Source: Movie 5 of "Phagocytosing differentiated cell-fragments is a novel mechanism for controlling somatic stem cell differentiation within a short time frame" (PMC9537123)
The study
The authors incubate somatic stem cells with fragments of apoptotic differentiated cells, called DDCs, and examine how the stem cells interact with the fragments and what lineage markers they express.

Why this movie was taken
It tests human bone marrow mesenchymal stem cells (h-MSCs, the SSEA-3-negative fraction) with chondrocyte fragments. The h-MSCs carry a SOX9 promoter-mCherry lentivirus, so red reports activity of the promoter of SOX9, a chondrocyte-lineage marker. Green (GFP) marks fragments of mouse chondrocytes killed with rotenone. The cells are in suspension culture, filmed live by laser confocal microscopy. The first frame includes a grey transmitted-light-like background; the last is a closer view on black. The blue outlined surfaces are not explained in the caption; Hoechst nuclear stain and Imaris rendering are described for related live imaging, so they may be rendered nuclei. Frame interval, duration and scale are not given for this movie, and no clock is printed.

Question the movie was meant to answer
Over time, where are the green fragments relative to the h-MSCs, does the red reporter signal change, and are the two related?

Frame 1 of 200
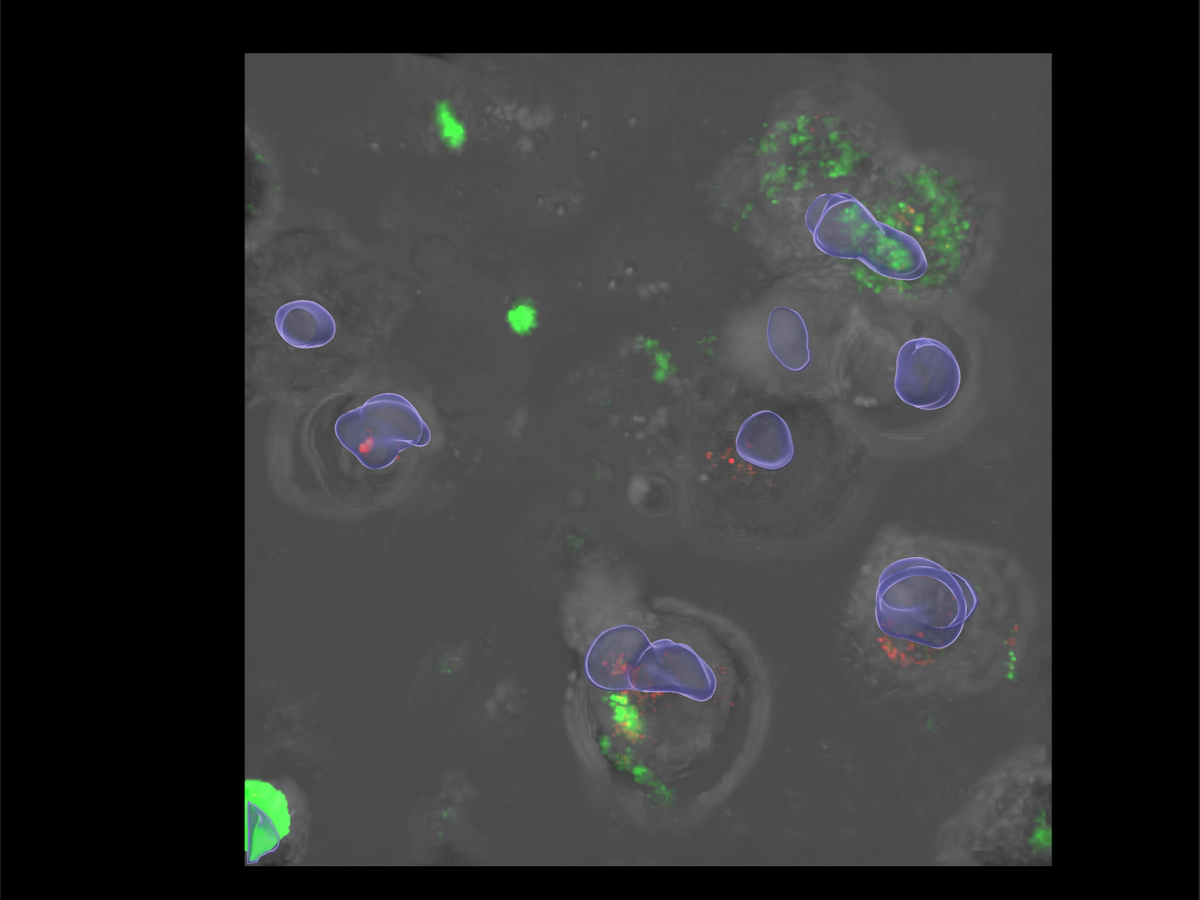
The human mesenchymal stem cells here are rounded in suspension among debris from mouse chondrocytes killed with rotenone. Dying cells generally expose phosphatidylserine and break into membrane-bound fragments, which neighbours, mesenchymal stem cells included, can bind, engulf and pass to lysosomes. The experiment asks whether contact with or uptake of chondrocyte material switches on the SOX9 promoter, reported by mCherry; SOX9 is a transcription factor that drives the chondrocyte program.

Fragment capture seems already under way. Some GFP clumps lie free between cells, while one cell with two closely apposed nuclear surfaces (probably nuclei) holds large GFP pieces beside them, and an adjoining pair of cells is peppered with small GFP puncta. Those puncta could be engulfed material being broken down, but fragments stuck to the surface would look similar in this projected view. The very bright GFP body at the field edge, with a rendered surface within it, may be a chondrocyte that has not fragmented.

The mCherry signal is weak and granular, mostly near nuclei, and appears even in cells with no obvious GFP, so at this point it does not simply track fragment load. A freely expressed reporter would usually fill the cytoplasm; these granules may be mCherry accumulated in lysosomes, or autofluorescence, making this a low baseline.

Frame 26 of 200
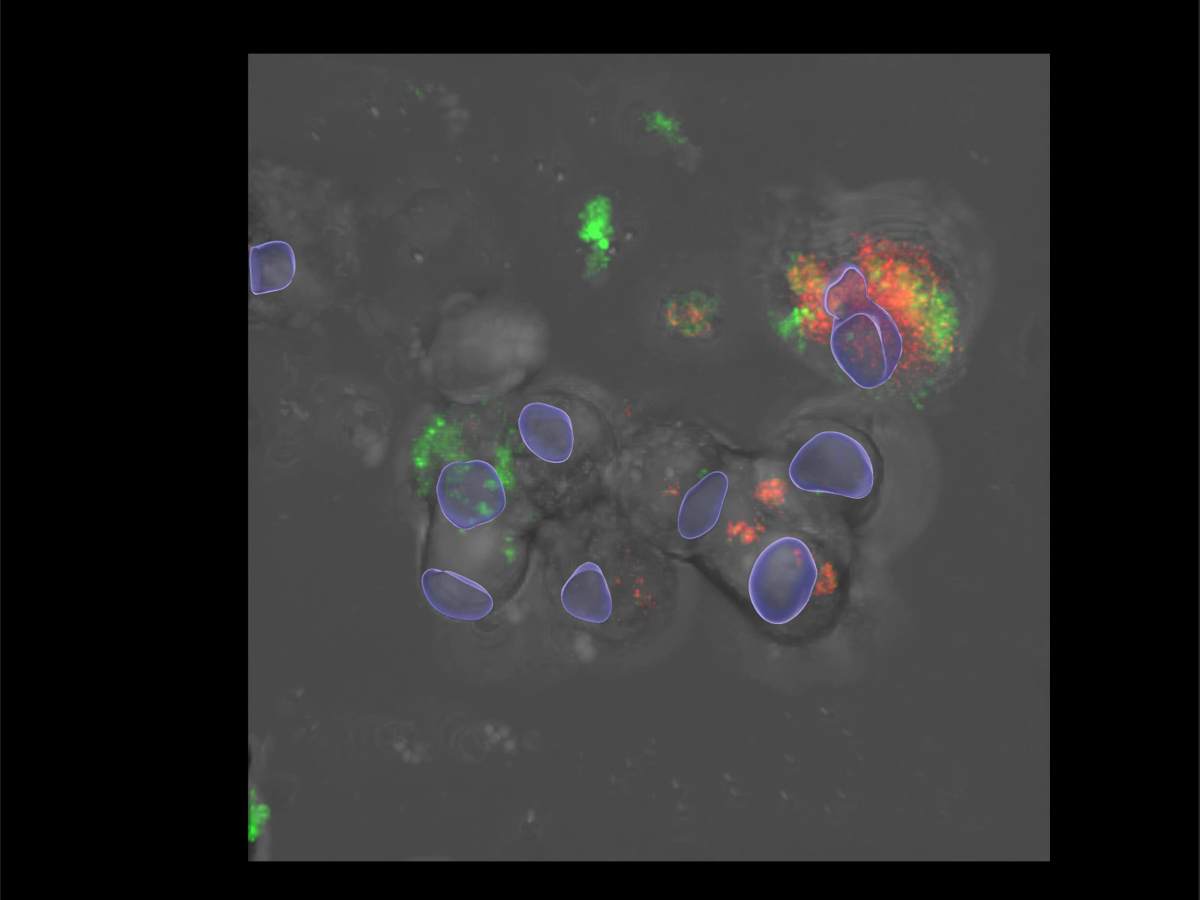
The stem cells gather from scattered singles into a compact cluster, probably through drift and collisions followed by adhesion, as suspended mesenchymal stem cells commonly do. By now several nuclei sit within one shared outline. Cells and fragments shift so much between time points that few can be followed with confidence.

Early on, a cell holding GFP fragments, probably the one seen at the start, shows denser perinuclear SOX9-mCherry granules at the next time point. It then drops out of recognition, so promoter activation cannot be separated from a cell turning or changing depth. The strongest mCherry comes later, in a newly visible cell beside the cluster, where dense granules surround the nucleus and intermingle with abundant GFP. Total mCherry signal jumps about eightfold in that single step. This fits fragment uptake accompanied by promoter activity, but the cell is already bright, so it probably moved into view and its switch-on was not recorded.

Inside the cluster the two signals separate: a GFP-rich cell shows little mCherry, while neighbours hold compact mCherry patches with little GFP. Delayed expression after GFP is degraded could explain this, as could baseline variation. A small free body without a rendered nucleus also carries both signals, so some of the mCherry-channel signal may be autofluorescence or stem-cell debris.

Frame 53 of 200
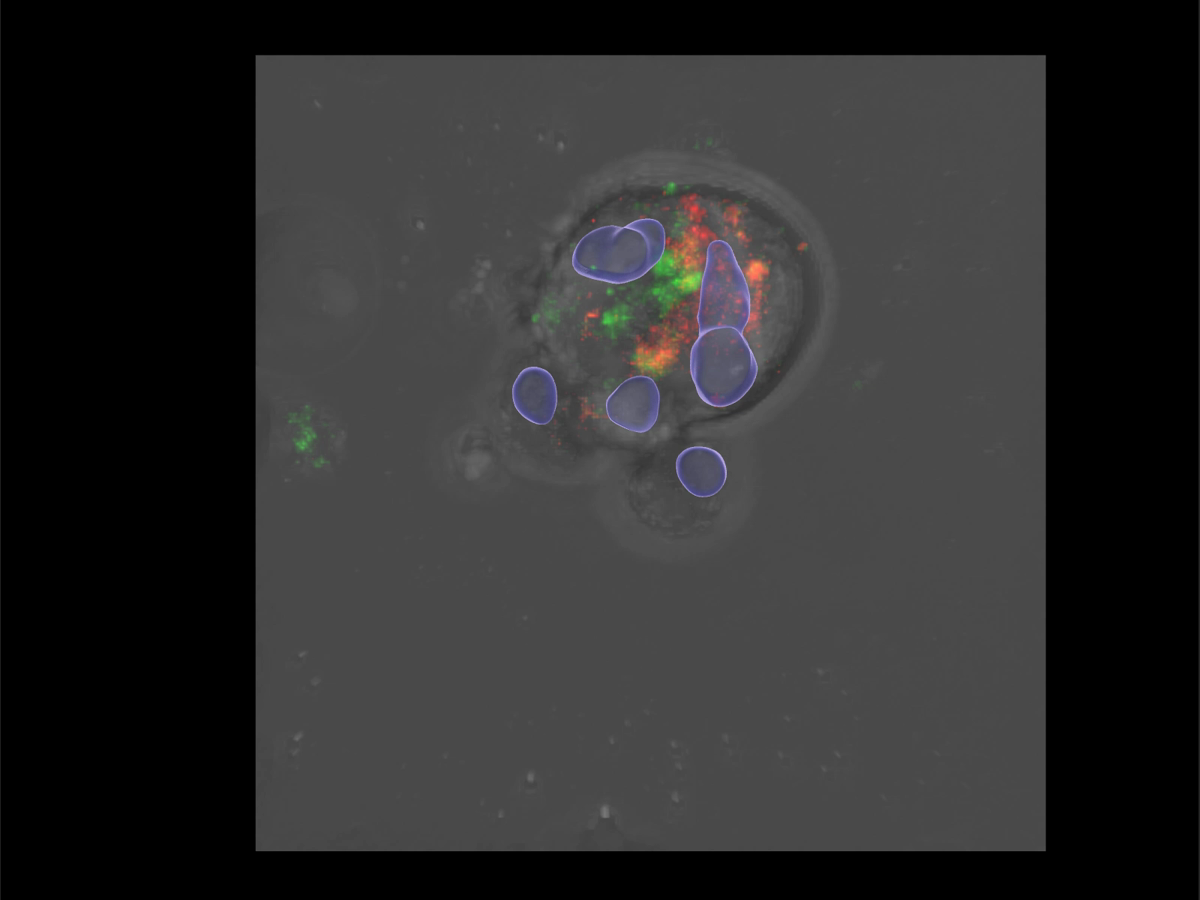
The stem cells compact from a loose chain into a rounded aggregate, as cells in suspension often do when cadherin adhesion and cortical tension draw their contacts together. The strongly mCherry- and GFP-positive cell drifts onto the cluster, flattens against it and becomes enclosed in a smooth common outline. A nucleated cell with little of either signal separates from the cluster; the similar cell now at its lower edge may be the same one reattaching.

The aggregate gains its strong SOX9-mCherry mainly by taking in an already bright cell, which does not show that its neighbours switched on the promoter. Total mCherry then falls to about half of its value when that cell first appeared, even as the cells compact. A stable reporter protein would not normally vanish this way, so bleaching or cells tumbling deeper is more likely than the promoter shutting off. GFP and mCherry granules now lie interspersed among several nuclei, with only partial overlap. Rearrangement, tumbling or transfer between cells could spread them this way, and lost cell boundaries prevent a choice. Nuclear surfaces that briefly join and then separate are probably rendering merges of touching nuclei, not nuclear fusion.

Some GFP fragments remain free, so capture is incomplete.

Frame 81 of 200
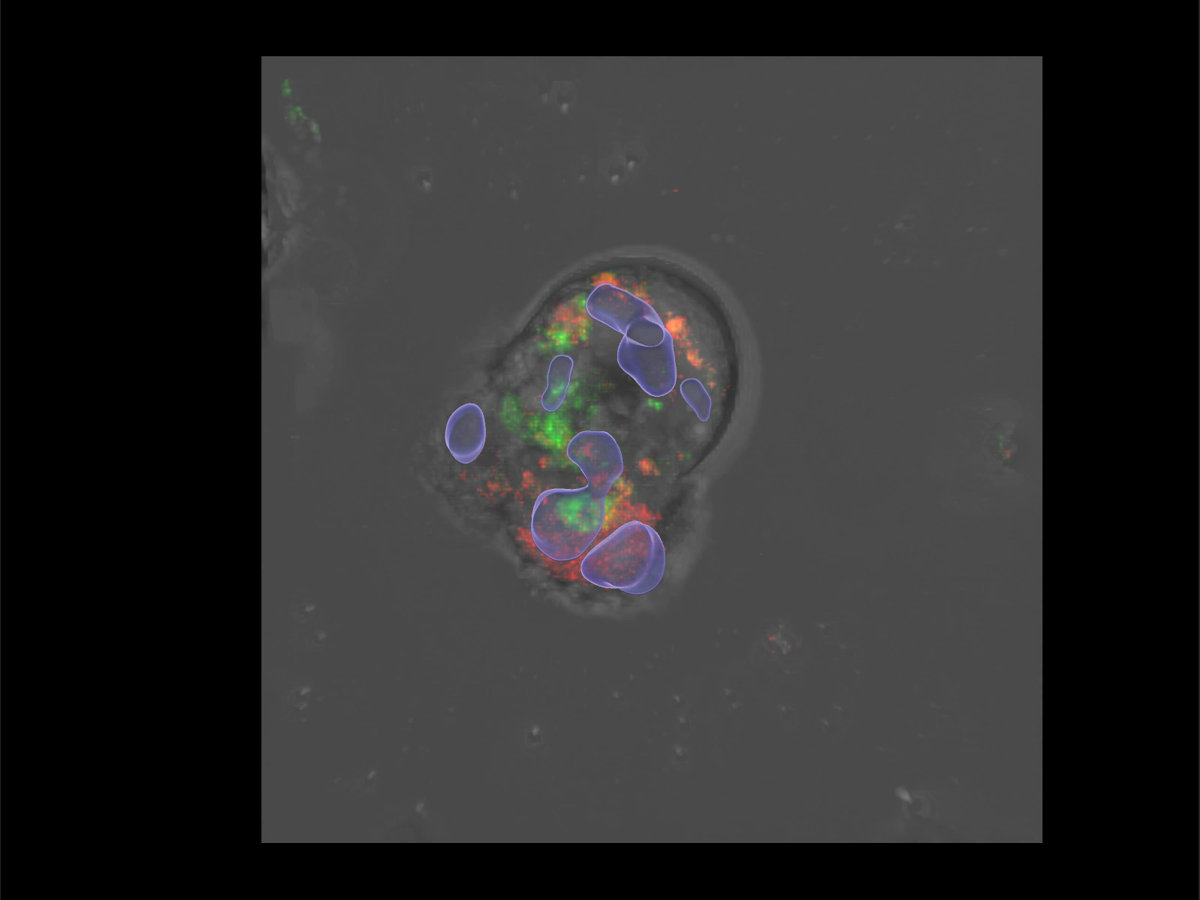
The stem cells keep compacting and now rearrange within the aggregate. The rounded cell protruding from its lower edge, still poor in both signals, stays attached and flattens until its outline merges with the group, supporting adhesion rather than chance contact. Soon afterwards nuclei with dense mCherry and a GFP patch come to occupy the lower end, and they stay there while nuclei in the upper half regroup at the last time point. A compact bright mCherry clump appears to remain near the outer rim. Different parts moving at different times suggests cells sliding past one another, perhaps with some tumbling, rather than rigid rotation.

SOX9-mCherry granules now surround nuclei at both ends. The lower end brightens over a few time points and total mCherry nearly doubles, but about a third of that signal is gone again at the next time point. mCherry is a stable protein, so such a brief rise is better explained by positive cells turning into and out of view than by promoter activation. GFP persists as clumps and puncta, overlapping mCherry in places but not throughout, so contact or uptake remains only loosely linked to reporter activity. Small mCherry specks in drifting debris again warn that not every granule reports promoter activity.

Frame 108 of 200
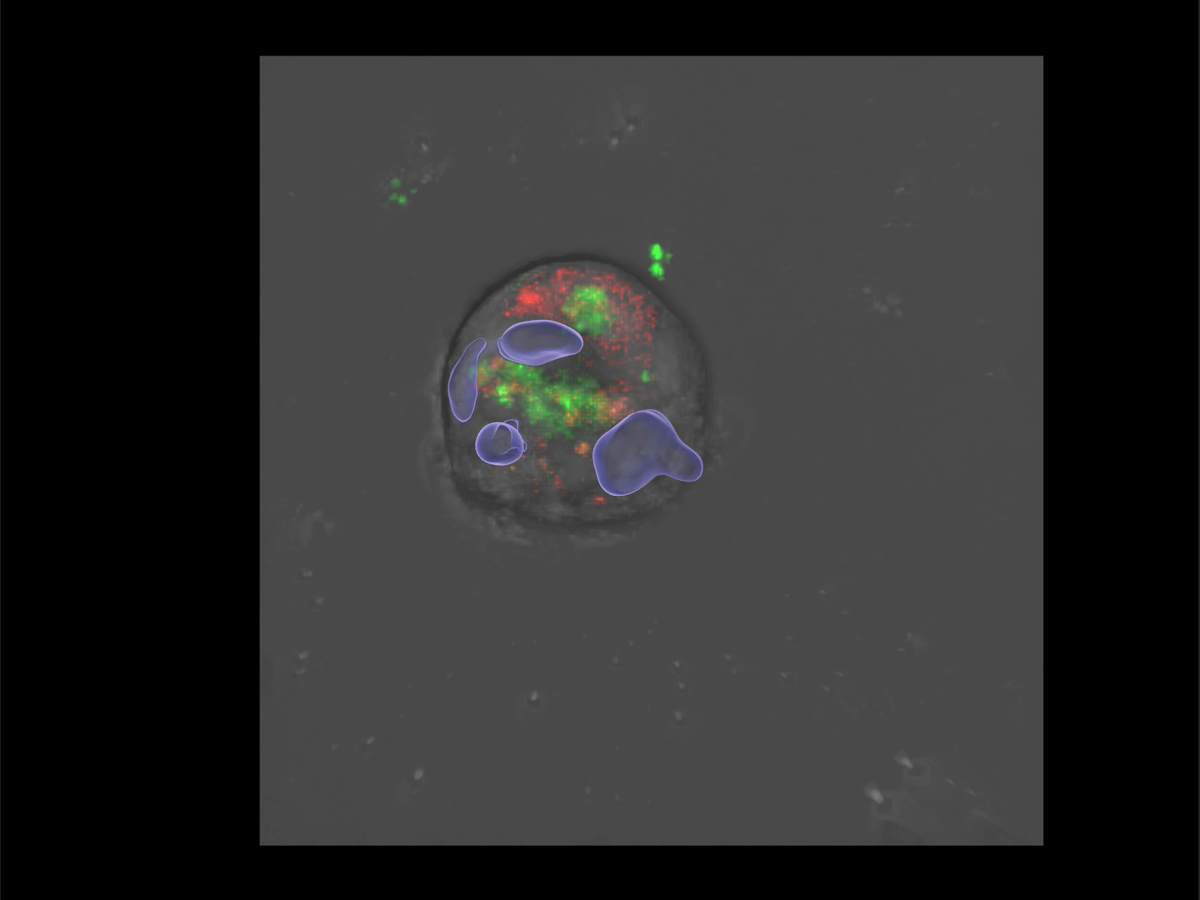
The stem cells pull their lobed cluster into a nearly smooth sphere, with the lower lobe shifting and reshaping before it is absorbed. Such rounding usually reflects adhesion and cortical tension reducing exposed surface. The layout inside keeps changing: a GFP patch ringed by fine SOX9-mCherry granules, first at the lower end, seems to pass along one flank and finish at the top. If it is the same cell, then tumbling or sliding carries fragments and reporter together as one unit, which would fit both lying in or on that cell.

A second broad GFP zone persists centrally with sparser mCherry, so fragment load still does not predict reporter level. Overall mCherry shows no clear rise; changes in its distribution can be explained by movement. The fall in nuclear surfaces probably reflects tumbling and rendering, not nuclear loss.

A GFP fragment appears at the rim, and a GFP pair later sits just outside; contact is possible, but no engulfment is visible. Another nucleated cell drifts near and leaves without joining.

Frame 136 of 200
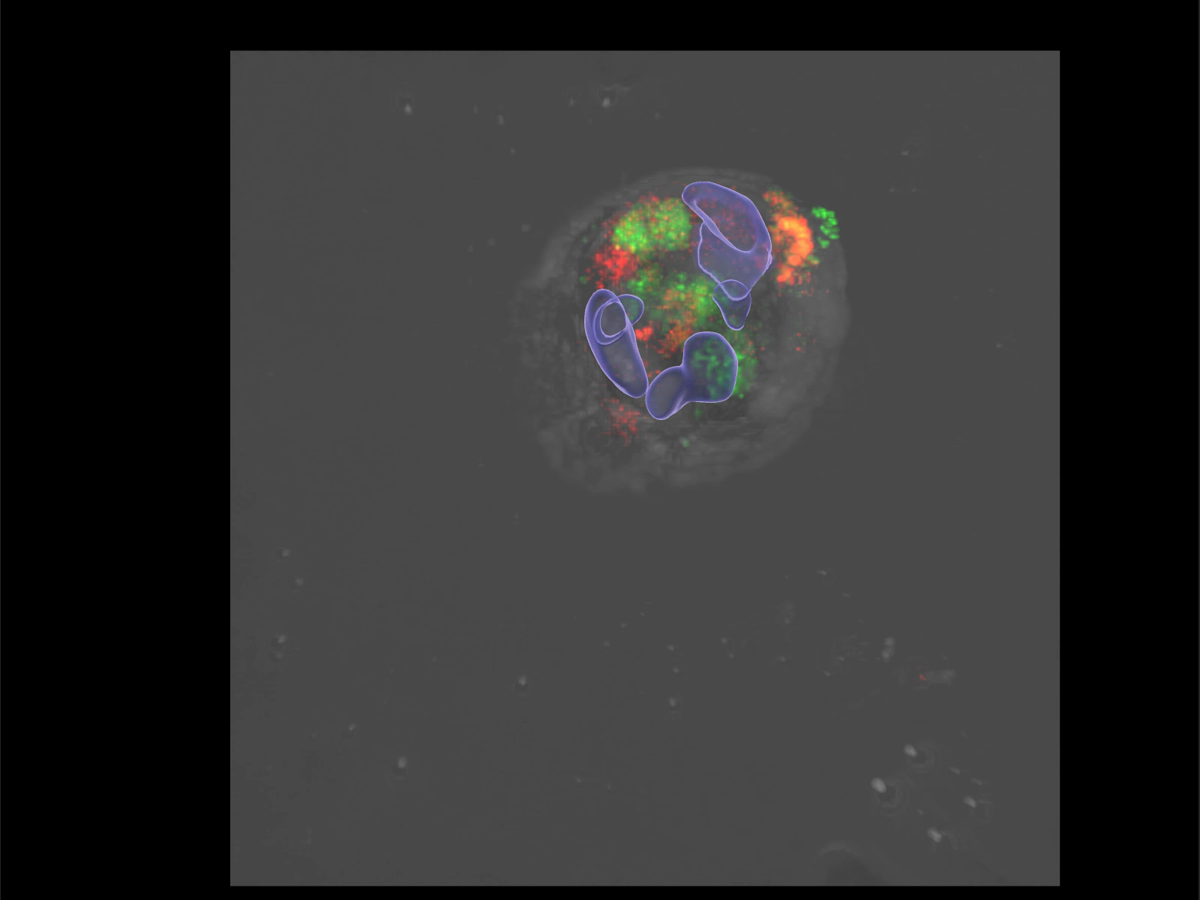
The stem cells remain together as the aggregate drifts, but they still reshape inside it: one flank briefly bulges and is drawn back in, and nuclear surfaces regroup. Their number rises again, supporting the view that nuclei had been hidden or merged rather than lost.

The clearest new feature is at the rim. A compact patch carrying both signals lies there early on and then is lost from view. Later a small bright spot appears beside one nucleus, stretches into a thin crescent, broadens while the aggregate's outline is still sharp, and becomes a large granular mass, several times the spot's area, as a GFP clump first appears outside it. The mass carries signal in both channels, so it may be reporter beside ingested fragments, perhaps in lysosomes, or autofluorescent material. Stepwise enlargement during tumbling fits a deposit turning into view; fresh promoter activity is possible, but nothing here isolates it. The outline blurs only at the last step, so a focus shift cannot explain the whole change. The GFP clump may be a newly captured free fragment, but its attachment was not seen.

Deeper inside, GFP and mCherry granules intermingle more closely in places, while mCherry-rich areas with little GFP persist. Contact and reporter remain associated locally, without a demonstrated sequence.

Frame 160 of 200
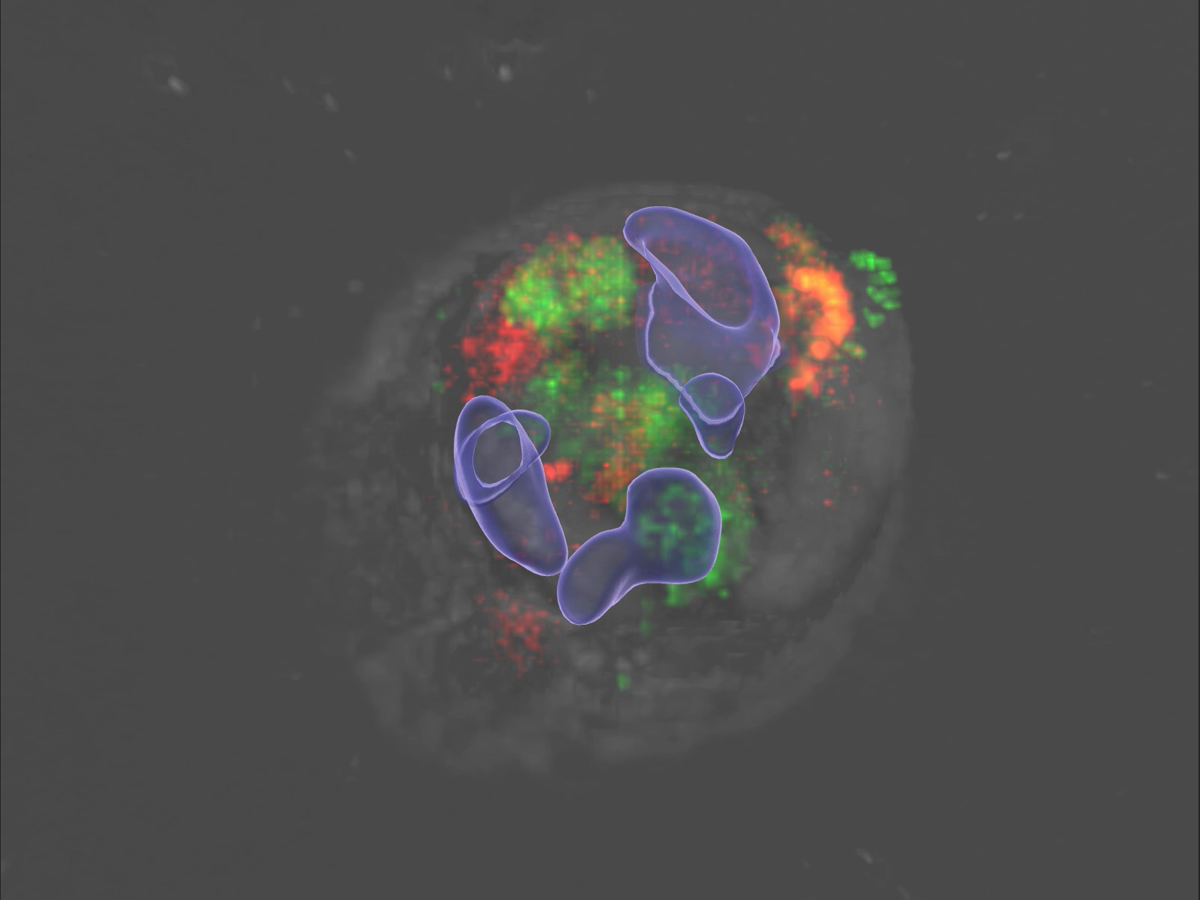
The stem cells show no visible change here: nuclei, granules and fragments keep the same arrangement while the view enlarges and tilts slightly, as if one time point were held. The larger appearance is therefore not aggregate growth, and no new reporter activity or uptake can be read from it.

The closer view does clarify how the chondrocyte material is arranged. At the rim, the mass with both signals resolves into bright granules curved around a dimmer centre beside a nucleus, which would fit lysosomes or other vesicles packed in the cytoplasm, though autofluorescence remains possible. The neighbouring GFP clump consists of separate pieces with almost no mCherry at the aggregate's outer edge, so it is probably attached to the surface or only recently taken up.

On the opposite flank, a GFP-rich patch adjoins an mCherry-rich patch, with only sparse mixing. GFP puncta overlying a lower nucleus probably lie above or below it in projection. Fragments and SOX9 reporter are neighbours here, but cause remains unshown.

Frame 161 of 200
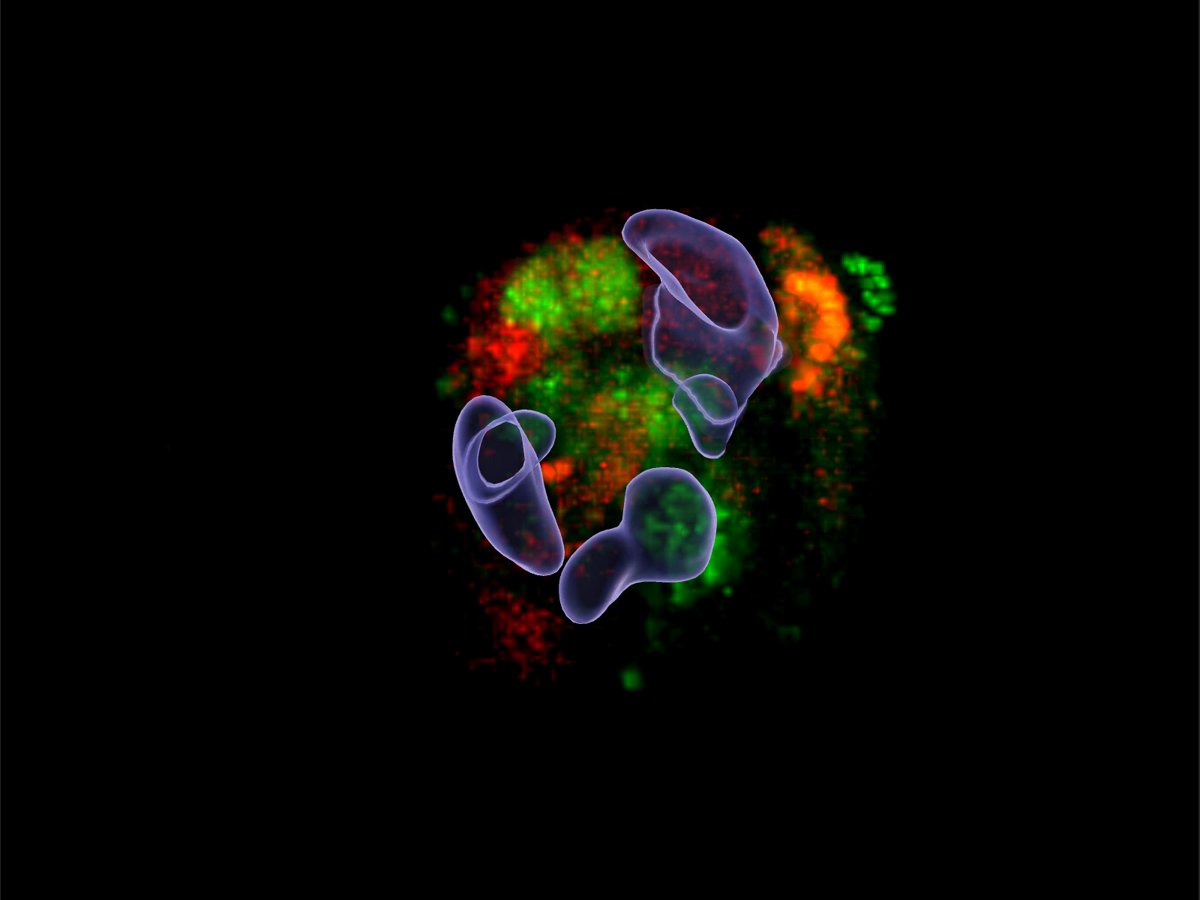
The stem cells do not visibly change: nuclei, SOX9-mCherry granules and chondrocyte fragments hold the same positions. The transmitted-light layer has been removed, so the stronger-looking fluorescence is a display effect and not a burst of promoter activity.

Against black, faint signal emerges where the aggregate had looked almost empty. Fine mCherry specks lie across the large upper nuclear surface and along the flank below the bright rim mass, with weak GFP among them. This could be low baseline reporter and dispersed fragment remnants, but autofluorescence or out-of-focus light would look much the same. Cells described earlier as poor in either signal may therefore be dim, not negative.

The strongest patches keep their relationships: the rim mass carries both signals, the GFP pieces outside it remain nearly free of mCherry, and the GFP-rich and mCherry-rich patches on the opposite flank stay mostly separate. With the cell outline gone, this view cannot establish whether the outer pieces are attached or internalised.

